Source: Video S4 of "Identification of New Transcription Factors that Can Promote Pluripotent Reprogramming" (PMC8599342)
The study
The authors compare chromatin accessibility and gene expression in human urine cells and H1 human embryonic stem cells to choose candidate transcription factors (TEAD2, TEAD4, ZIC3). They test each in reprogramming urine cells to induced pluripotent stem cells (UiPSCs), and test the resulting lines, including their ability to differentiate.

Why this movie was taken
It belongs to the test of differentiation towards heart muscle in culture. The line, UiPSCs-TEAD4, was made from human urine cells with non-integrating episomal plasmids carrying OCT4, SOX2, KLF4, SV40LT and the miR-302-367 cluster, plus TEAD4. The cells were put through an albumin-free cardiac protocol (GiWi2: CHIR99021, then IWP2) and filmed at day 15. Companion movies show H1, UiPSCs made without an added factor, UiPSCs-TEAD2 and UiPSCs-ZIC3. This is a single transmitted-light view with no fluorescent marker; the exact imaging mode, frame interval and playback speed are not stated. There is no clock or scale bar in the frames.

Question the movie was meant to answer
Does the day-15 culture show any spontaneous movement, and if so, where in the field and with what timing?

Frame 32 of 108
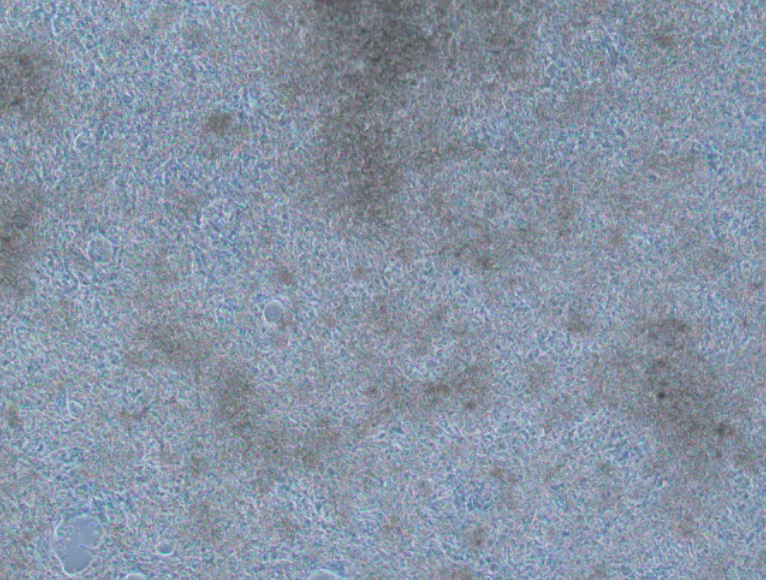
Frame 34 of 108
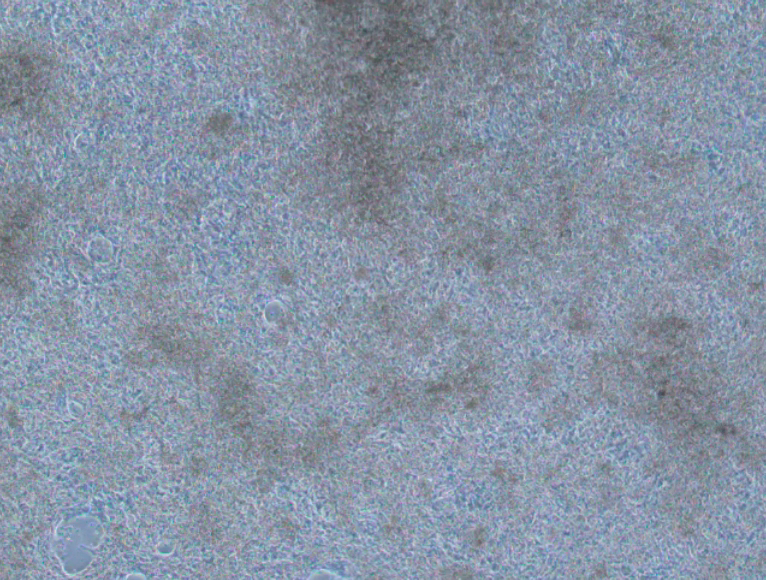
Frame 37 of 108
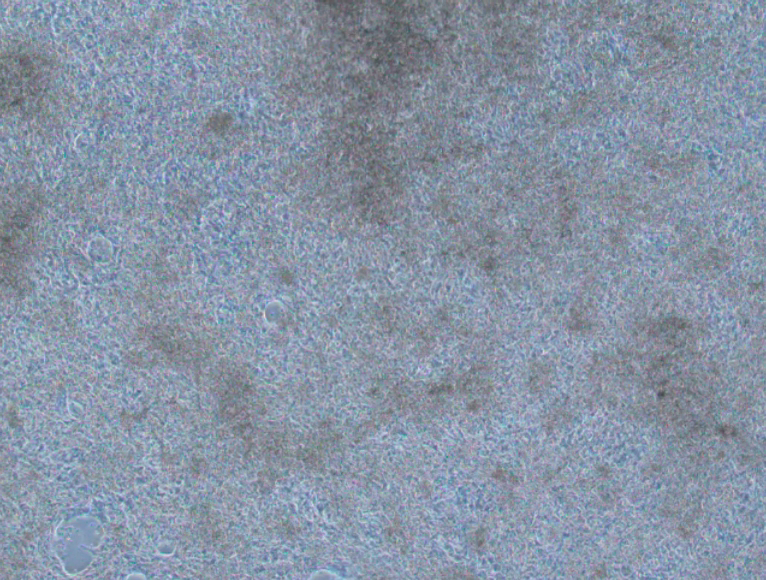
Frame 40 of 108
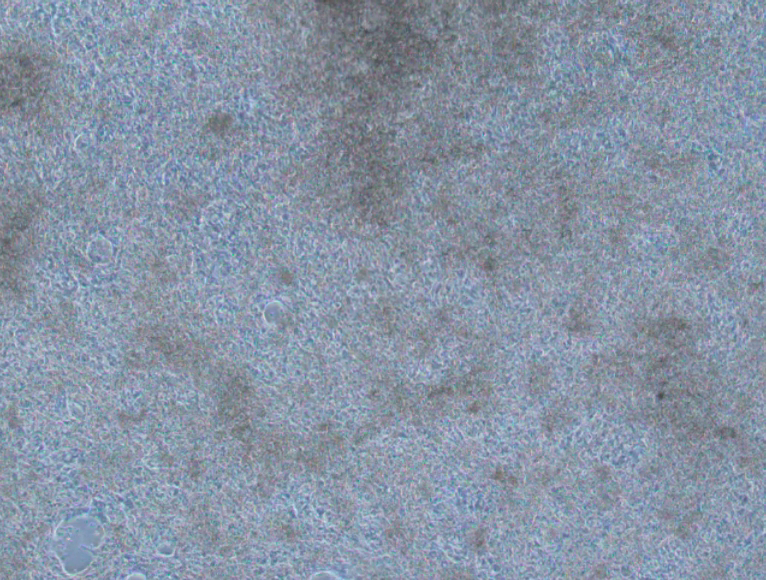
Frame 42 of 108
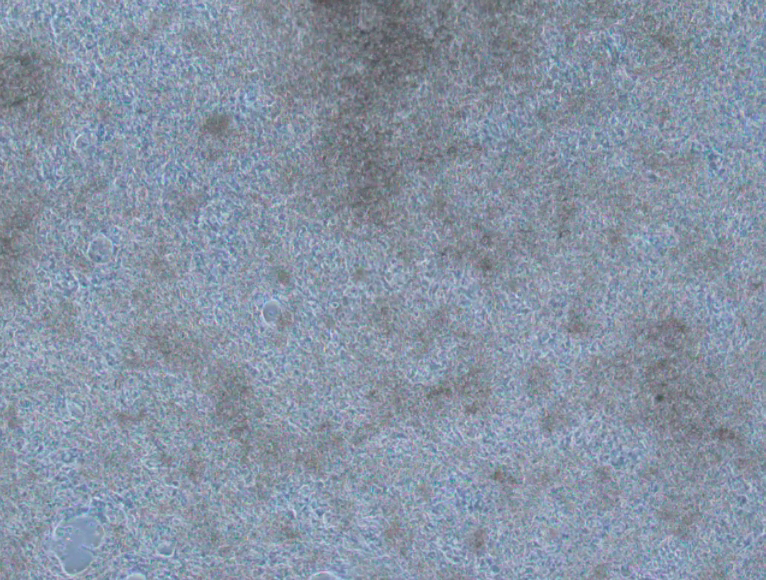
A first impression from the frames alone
One contraction has two counter-directed phases, with the halves peaking about ten frames apart. Seen in frames: the far half shortens first (about 4% area loss by frame 37, held near frame 40). The lower sheet follows, and gap-side tissue shortens while the far half relaxes (peak about 47-48). Central tissue is pulled away from the gap side, then past rest the other way. Displacement past rest argues against recoil alone. The lag is about a sixth of the 59-frame interval, which is large for a confluent sheet if conduction is fast. Known: in other hiPSC-cardiomyocyte sheets contraction order need not follow electrical order. Inference: slow or detoured conduction, weak coupling, or near-synchronous excitation of groups with different contraction kinetics, where the stronger or faster group first stretches the other.

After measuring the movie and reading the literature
Heartbeat wave skirts a strip that barely contracts
In both recorded beats of one dish of lab-grown human heart cells, the right side shortens first, then the bottom, then the left about nine to ten frames later, while most of a central strip is only stretched one way and then the other.

The first reader saw the two halves of this day-15 heart-muscle sheet contract in turn. The pixels confirm it in 2 of 2 beats of one field. The right starts shortening at about frame 31 and peaks near 37. The lower sheet follows, peaking at 41-43. The upper left starts at about frame 40 and is shortest at 46-48, when the right is back at rest. The left falls well below its resting area (-5.9% over a coarse block), and central tissue moves right and then left past rest. The next beat repeats the timing (r = 0.98).

Recoil fails. An elastic sheet driven only by the observed right-side motion predicts at most 0.3% shortening on the left, against 5.5% observed on average. A synthetic right-only contraction produces no false strain on the left.

The strain maps add that the central strip is mostly passive: 88-91% of its grid points never shorten by more than 1% in either beat. Outside the right zone, onset follows distance through the contracting tissue (r = 0.82 and 0.92) far better than straight distance (0.35 and 0.38). On the upper left, tissue nearer the right half starts later, so the wave does not come straight across the strip. I therefore read the ten-frame lag as one beat travelling around the strip.

Several results limit this. I first thought the beat crossed a visible bridge at lower right. A further test went against that: the lower sheet starts at the bottom edge of the frame and spreads upwards, with the bridge last. The link between right and lower tissue is probably outside the view, and separate sources with a fixed lag are not excluded. No path gradient is resolved in the right zone, and tissue stretched beforehand tends to start later, so mechanics shifts apparent onset. A video-compression jump may shift the left onset by one or two frames.

Electrical cause is untested. Contraction order can differ from electrical order (PMC7511828), and multiphasic motion occurs on rigid plastic with uniform action potentials (PMC9299844). The frame rate is unknown, so I give no speed.

None of the four companion movies shows the full pattern, but only TEAD2 is a fair test; it has a milder spread of about four frames. Nothing can be attributed to TEAD4.

The paper reports only that most cells contract. Waves that go around non-conducting tissue are known from electrical mapping (PMC6438583). This is a mechanical, label-free example of a known kind. Voltage or calcium imaging of a wider field, with pacing from the left, would decide.

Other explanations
1. Passive recoil. Elastic model driven by observed right (or right plus lower) motion, three substrate stiffnesses: left mean -0.11 to +0.12% and never below -0.27% at frame 47; observed mean -5.45%, minimum -11.5%. <2%.
2. Near-synchronous excitation of groups with different strength or speed (PMC9299844). For: known on rigid plastic; prestretch predicts later onset. Against: path ordering survives allowing for prestretch, smooth order over a large field, left lag about 9 frames at about 1% prestretch. About 17%.
3. Two or more independent pacemakers, or separate off-frame sources for right and lower/left tissue with a fixed lag. For: lower sheet starts at the bottom edge. Against: same lag in 2 of 2 beats; two beats cannot exclude it. About 8%.
4. Stretch-triggered left zone. Against: starts away from the most stretched border. About 5%.
5. Drift, focus, codec artefact: stable rest, synthetic control, repeat; <2% for the pattern, though left onset may be off by 1-2 frames.
Within the leading explanation, off-frame entry into the lower sheet is now favoured over the visible bridge.

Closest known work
Nearest: PMC6438583 (passages opened): neonatal rat monolayers in which electrical waves are blocked by non-conducting areas and go around, with local delay. Same: ordered detour around non-participating tissue. Differs: rat, paced, electrical mapping. Left as new here: only a label-free strain example in a day-15 human sheet, with the passive strip pulled both ways; conduction itself not measured.
PMC9299844 (opened): multiphasic contraction on rigid plastic with uniform action potentials; main rival.
PMC7511828 (opened): hiPSC-cardiomyocyte sheets where contraction starts at several sites and need not follow electrical order.
PMC6610482 (opened): hiPSC-derived atrial-like isthmus, delay and block at narrow-to-wide step; less relevant now that the bridge is not supported.
PMC5339708 (opened): hESC-cardiomyocyte conduction about 35 mm/s at day 18; not comparable without a frame rate.
PMC13586264 (not opened, abstract only): label-free monitoring of contraction wavefronts.

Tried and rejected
- My own first reading that the beat crosses a visible bridge at (540,400): rejected after; the lower sheet starts at the bottom edge and the bridge is late.
- 'The strip never shortens': narrowed to 88-91% of its grid points.
- Passive elastic explanation: rejected.
- Tracking artefact: rejected by synthetic warps.
- Codec refresh as the whole cause of late left onset: rejected, but 1-2 frames uncertainty remains.
- Whole-field path-length comparison (r 0.84-0.94 against 0.73-0.79): replaced by the stricter comparison without the right zone, because that path ran through the bridge.
- Phase maps for H1, UiPSC, ZIC3: uninformative.
- Absolute conduction speed: dropped.

